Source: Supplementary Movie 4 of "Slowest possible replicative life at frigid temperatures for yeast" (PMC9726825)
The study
The authors keep budding yeast (S. cerevisiae) at 0–5 °C and follow single cells for weeks, asking what sets how fast a cell grows, goes through the cell cycle, or dies, and what part reactive oxygen species and gene-expression speed play.

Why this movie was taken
It is one of the single-cell recordings used to follow the cell cycle at 5 °C. The strain carries H2B-GFP (green; histone, labels nuclear DNA, its level a proxy for DNA amount) and Whi5-mCherry (red; a regulator of the G1-to-S transition that moves from nucleus to cytoplasm when a cell exits G1). Green and red together look yellow. Cells from a high-density culture (initially about 6,250 per ml) spent 14 days at 5 °C before filming. One panel: brightfield merged with both fluorescence channels (maximum z-projections), drift corrected, wide-field microscope. Snapshots were taken about twice a day; the file has 17 frames, so some intervals may be uneven. The printed clock, Day 14.5 to Day 23.5, apparently counts days at 5 °C. Scale bar 3 µm.

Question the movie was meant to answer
What happens to the cell's size, its DNA signal and the location of Whi5 over these days at 5 °C?

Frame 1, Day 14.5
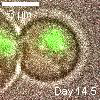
Each budding yeast cell decides in G1 whether to commit to division. Whi5 sits in the nucleus and holds back SBF, the transcription factor that drives the G1/S genes. As Cln-Cdk1 phosphorylates it, Whi5 leaves for the cytoplasm, and a bud and DNA replication normally follow. New histones are made alongside new DNA, so H2B-GFP serves as a proxy for DNA content. At 30 °C a cycle takes about an hour and a half; at 5 °C enzymes, ribosomes and transcription run far slower, and the movie asks whether growth, replication and Whi5 exit still proceed over days.

After two weeks in the cold, the central cell is intact and nearly round, about 5 µm across, with no bud visible. Its chromatin is one compact H2B-GFP mass about 2 µm wide, set off-centre, perhaps beside a vacuole. Whi5 is not concentrated there: Whi5-mCherry is no stronger over the chromatin than in the cytoplasm, which carries a diffuse signal above the medium. The neighbour's nucleus also lacks Whi5. Normally this means a cell between Start and mitotic exit. With no bud here and two cells pressed together in the same state, the pair may be a mother and daughter just finishing division, but that is a guess; each could also have passed Start without yet budding.

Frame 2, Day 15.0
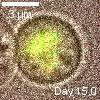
Whi5 has moved into the nucleus, so the cell is now in G1 with Whi5 restraining SBF. Whi5-mCherry fills the whole area marked by H2B-GFP and is nearly twice as strong there as in the cytoplasm, whereas half a day ago it was even across the cell. Whi5 normally returns to the nucleus when mitotic cyclins are destroyed at mitotic exit (PMC4943722). Its arrival in a cell that has no bud but touches a neighbour fits the completion of a division that began before filming; the division itself was not seen. The strong H2B-GFP at Day 14.5 gave no signal in the mCherry channel, so spill-over does not explain this overlap.

The H2B-GFP mass is also broader, about 3 µm across, irregular and with a lobe to one side. Because Whi5 fills the lobe too, it is probably part of the nucleus, perhaps relaxing after mitosis or deformed by a vacuole. The earlier H2B-GFP was saturated, so the larger area says nothing about replication.

The cell is about 7% wider, near 5.6 µm, compatible with growth, though part of this first step may be focus. The neighbour's nuclear signal is out of view.

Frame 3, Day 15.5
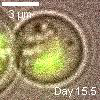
The cell stays in G1 with nuclear Whi5, and its neighbour is now in the same state. Whi5-mCherry follows the whole H2B-GFP mass, including its tapered end, at nearly twice the cytoplasmic level, and no bud has formed. The neighbour's nucleus is in view again and now also holds Whi5-mCherry, which it lacked at Day 14.5. Two touching cells that have both regained nuclear Whi5 between Days 14.5 and 15.5 strengthen the idea that they are a mother and daughter that have just divided, although parentage cannot be traced. In the central cell, Cln-Cdk1 has probably not yet phosphorylated enough Whi5 to free SBF, which is plausible when cyclin synthesis is slowed at 5 °C.

The chromatin is again one coherent mass, about 1.2 µm from its earlier position and nearer the opposite side of the cell. Vacuole remodelling may have pushed the nucleus, or the whole cell may have rolled. Nothing indicates nuclear division.

The cell has widened by about another 3%, to 5.7 µm. One such step is close to focus error, but it continues the rise from Day 14.5.

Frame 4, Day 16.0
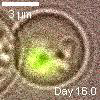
The cell remains in G1: it has no bud, its chromatin is one mass, and Whi5 is still nuclear. Whi5-mCherry covers the H2B-GFP mass without a gap and is about twice the cytoplasmic level. The darker core within the chromatin is a granule lying over the nucleus, which dims the merged light there; Whi5 is not lost from that spot. SBF therefore probably stays restrained.

The nucleus has shifted about 0.7 µm back toward the neighbour, while the streaked cytoplasm opposite has become smooth and dark granules now lie beside and over the chromatin. Vacuoles and lipid droplets are probably rearranging, or the cell has rolled. Either way, the cytoplasm is not frozen at 5 °C.

The outline is about 4% wider, close to 6 µm. The cell has widened in each half-day so far, and its rim looks much as it did at Day 15.5, so growth in G1 is now a better reading than a change of focus. A spherical cell would have gained roughly a quarter in volume since Day 15.0. The neighbour's H2B-GFP is out of view again.

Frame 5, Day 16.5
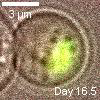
The cell stays in G1, with Whi5 still nuclear and no bud. Whi5-mCherry covers the whole H2B-GFP mass at nearly twice the cytoplasmic level; the brighter streak along its middle coincides with a bright brightfield feature, so it need not be a local concentration of Whi5. Nothing indicates that SBF has been released.

The nucleus lies nearly 2 µm farther from the neighbour, near the opposite side of the cell, and the granules around it are rearranged. Repeated shifts back and forth suggest vacuole remodelling or rolling of the whole cell, rather than a nucleus moving toward a bud site. The chromatin is elongated, about 3 µm by 1.9 µm, but remains one mass. Its stretch could come from the viewing angle or pressure from a vacuole, so it does not show mitosis or replication.

The outline is about 2% wider, at 6.1 µm. That step alone is near the measuring error, but it extends the widening seen over the previous day and a half.

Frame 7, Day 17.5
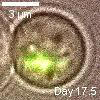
The cell is still in G1, with no bud after three days of filming. Whi5-mCherry fills the chromatin at Day 17.0, at about twice the cytoplasmic level, and remains nuclear at Day 17.5. Then a bright refractile body lies over the nucleus and saturates its core, while darker structures border it; this makes the overlap look patchy without any Whi5 leaving.

The nucleus stays on the far side until Day 17.0, then shifts about 1.5 µm back toward the neighbour within half a day. The chromatin now lies across the cell, just over 3 µm long, and tapers into a fainter end that is joined to the main mass. Division would normally give two similar masses, one entering a bud, so a nucleus stretched around organelles is likelier. The surrounding granules have also rearranged, again fitting vacuole remodelling or rolling.

The cell is now about 6.25 µm wide, 2% more than at Day 16.5 and about 20% more than at Day 14.5. Each half-day step is small and focus varies, but their sum is too large and too consistent to dismiss: the cell has probably gained more than half its initial volume in three days without budding.

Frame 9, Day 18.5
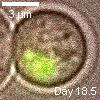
The cell remains in G1: four days into filming it has no bud, and its chromatin is one mass. The fainter tapered end seen at Day 17.5 has been drawn in by Day 18.0, as expected of a deformable nucleus and not of a separating one.

Whi5-mCherry covers the chromatin at both Day 18.0 and Day 18.5, at nearly twice the cytoplasmic level, so Whi5 is still nuclear and presumably restraining SBF.

The nucleus moves about 0.8 µm toward the cell centre by Day 18.0, then about 1 µm back toward the neighbour by Day 18.5, again fitting vacuole remodelling or rolling. The H2B-GFP looks more even now that fewer granules lie over it. Its visible area has not increased since Day 17.5, so there is no sign of more DNA.

The cell is about 6.3 µm wide, roughly 1% more than at Day 17.5, which cannot be separated from the change in rim focus over this interval. Growth may have slowed after the rapid widening of the first three days.

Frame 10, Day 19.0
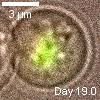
The cell remains in G1: no bud has formed, and its chromatin has moved about 1.2 µm from the edge near the neighbour to the cell centre without separating into two. A dark granule on the far side stays almost in place meanwhile. If it is the same granule, the nucleus has moved within the cell, perhaps displaced by a changing vacuole, which makes whole-cell rolling less likely for this interval.

The chromatin is oval, about 2.6 µm by 1.9 µm, no more elongated than half a day before, so nothing here suggests a spindle stretching it. Dark granules and bright spots lie over the nucleus and give the merged image its patches; H2B-GFP itself is one smooth mass. The patches give no measure of DNA content.

Whi5-mCherry still covers the chromatin at nearly twice the cytoplasmic level, and what looks like H2B-GFP alone lies where granules darken the view. Whi5 has not left the nucleus.

The outline is about 2% wider, near 6.5 µm. The step is within focus error on its own, though in the same direction as the earlier growth.

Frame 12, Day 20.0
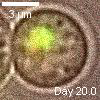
The cell still looks held in G1: no bud has formed, and its chromatin has rounded into a single compact mass about 2 µm across. It was elongated at Day 19.0 and still stretched at Day 19.5, so a change back to one round mass without separation argues against a mitotic spindle having stretched it. Passing pressure from a vacuole, or a tilted nucleus seen from a new angle, fits better. The nucleus first shifted about 1 µm toward the neighbour, then along that side of the cell, while dark granules rearranged.

Signal compatible with Whi5-mCherry overlaps most of the H2B-GFP, so Whi5 is probably still nuclear. A weaker patch beside the chromatin is relatively rich in Whi5-mCherry signal. It could be a histone-poor part of the nucleus such as the nucleolus, mCherry persisting in a vacuole, or autofluorescence; it is too local to show general Whi5 exit.

Cell width is essentially unchanged, so growth remains unresolved. The compact, bright chromatin likewise gives no measure of replication.

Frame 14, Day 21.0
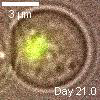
The cell remains in G1, with no bud after six and a half days of filming. Its chromatin stretched obliquely to more than 3 µm at Day 20.5, then drew back into one compact, slightly oval mass by Day 21.0. This second stretch and recovery without separation again fits a soft nucleus squeezed by a vacuole or seen at a new tilt, rather than anaphase. In yeast arrested in mitosis the vacuole is known to mould the nucleus (PMC9375157); whether it does so in these cold G1 cells is not shown here. The nucleus first moved about 1.3 µm along the side facing the neighbour, then returned about 0.5 µm.

Whi5-mCherry fills the chromatin through both shapes, at nearly twice the cytoplasmic level, and the cytoplasm gains no clear Whi5 haze, so Whi5 has not left. The mCherry-rich patch beside the chromatin is no longer distinct; it may have turned under the nucleus, so it cannot be assigned to the nucleolus.

The cell is about 6.4–6.5 µm wide, unchanged within error since Day 19.0. The side facing the neighbour stays flattened but now has a continuous rim, which could mean the neighbour shifted or the focus changed.

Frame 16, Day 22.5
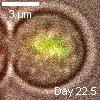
The cell stays in G1: after eight days of filming it has no bud, and its chromatin remains one connected mass. The nucleus moved about 0.8 µm from the side facing the neighbour toward the cell centre by Day 21.5, becoming almost round, then stretched to about 3 µm across the cell by Day 22.5. Two earlier stretches recovered, so vacuole pressure or a tilted nucleus is likelier than anaphase, but whether this one recovers is not yet known.

H2B-GFP is dimmer per area because the same signal is spread more widely: the total over the nucleus is nearly unchanged from Day 21.5. It therefore shows neither DNA loss nor replication.

Whi5-mCherry still covers the whole chromatin, well above the cytoplasm. The neighbour has become richer in mCherry signal without any matching rise in H2B-GFP, and a weak glow runs from it into the near side of the cell. Light from the neighbour could raise the cytoplasmic signal there, so this is no evidence that Whi5 is leaving. Why the neighbour brightens is not shown; autofluorescence of a failing cell is one possibility.

Cell width is unchanged at about 6.5 µm.

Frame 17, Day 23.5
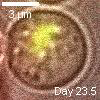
The cell ends the movie in G1: after nine days it has no visible bud, its chromatin is one mass, and Whi5 is nuclear. The chromatin remains nearly 3 µm long, but its long axis has swung steeply and its centre has shifted roughly 0.9 µm. Anaphase would normally stretch it along a mother-bud axis and separate two masses, so nuclear reshaping or rolling is likelier.

H2B-GFP is about as bright as at Day 22.5, and its total is steady, so nothing points to replication. Whi5-mCherry fills the chromatin well above the cytoplasm, so Whi5 is presumably still restraining SBF. The neighbour's mCherry-channel signal has risen further, and a glow falls off from it across the near half of the cell; this explains the mCherry-rich cytoplasm on that side better than Whi5 exit does.

The side that faced the neighbour has rounded out by about 0.3 µm, and the edge of another cell now lies against the rim elsewhere, with no neck joining them. Neighbours have therefore shifted, or the cell has rolled. Mean width is about 6.6 µm, against 5.2 µm at Day 14.5: for a sphere, roughly twice the volume, mostly gained in the first three days, without a visible division.

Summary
At 5 °C, this budding yeast cell stays in G1 for at least eight and a half days while it roughly doubles in volume. In G1, nuclear Whi5 restrains SBF until Cln-Cdk1 phosphorylates it, which allows Start, replication and budding. At Day 14.5 Whi5-mCherry is spread evenly, with none concentrated on the compact chromatin of the cell or of its neighbour. By Day 15.0 Whi5 has entered the cell's nucleus, and by Day 15.5 the neighbour's too. From then to Day 23.5 Whi5-mCherry covers the chromatin in every frame, at about 1.6–2 times the cytoplasmic level. No bud forms and no second nucleus separates.

The cell widens from about 5.2 µm (Day 14.5) to 6.0 (16.0), 6.25 (17.5) and 6.45 (19.0), changes little until Day 22.5, and reaches 6.6 µm at Day 23.5. Single steps are close to focus error, but frames with similar rims show the same rise.

The nucleus wanders by up to about 2 µm. Its chromatin stretches and recovers repeatedly while granules rearrange; vacuole pressure or rolling could explain this.

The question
The movie largely answers it. Size: the cell enlarges without dividing, about twofold in volume if spherical and about a third from Day 16.0 onward, with growth fastest in the first three days. Whi5: nuclear from Day 15.0 to the end with no exit; because H2B-GFP without nuclear mCherry is seen at Day 14.5, spill-over is not the cause of the overlap. DNA: H2B-GFP stays in one mass and its total shows no sustained rise from Day 15.0. The dimming at Day 22.5 is spreading of the same signal. Saturated pixels and unknown display scaling mean this argues against a doubling but does not measure DNA. Apparent gaps in Whi5 are granules lying over the nucleus.

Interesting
Growth continues while Start does not occur. In Supplementary Movie 3, a cell kept under the same conditions loses nuclear Whi5 and buds by Day 16.0, regains it by Day 17.0, and loses it and buds again by Day 18.0. The cold therefore does not simply forbid Start; sister conditions give very different G1 lengths. Nuclear Whi5-mCherry does not fall as this cell enlarges, in display units. In one model growth dilutes Whi5 until Start fires (PMC6218100), though other work finds no such dilution (PMC9284753). Undiluted Whi5 or scarce Cln3 could hold this cell, but the movie tests neither. High confidence in growth without Start, low in the cause. Quantify Whi5 concentration in raw data and test WHI5 deletion or extra CLN3 at 5 °C.

Two touching cells both gain nuclear Whi5 between Days 14.5 and 15.5. They are probably a mother and daughter leaving mitosis, so filming may have caught the start of this long G1. Moderate confidence; the division was not seen. Film earlier with a bud-neck marker such as a tagged septin.

The neighbour becomes bright in the mCherry channel at Days 22.5–23.5 without more H2B-GFP, and its glow reaches into the cell. It could be autofluorescent or dying. A separate, local mCherry-rich patch beside the chromatin at Day 20.0 may be nucleolus, vacuole or autofluorescence. The signals are visible, but their causes are uncertain. Use nucleolar and vacuolar markers, an untagged control and a viability dye.

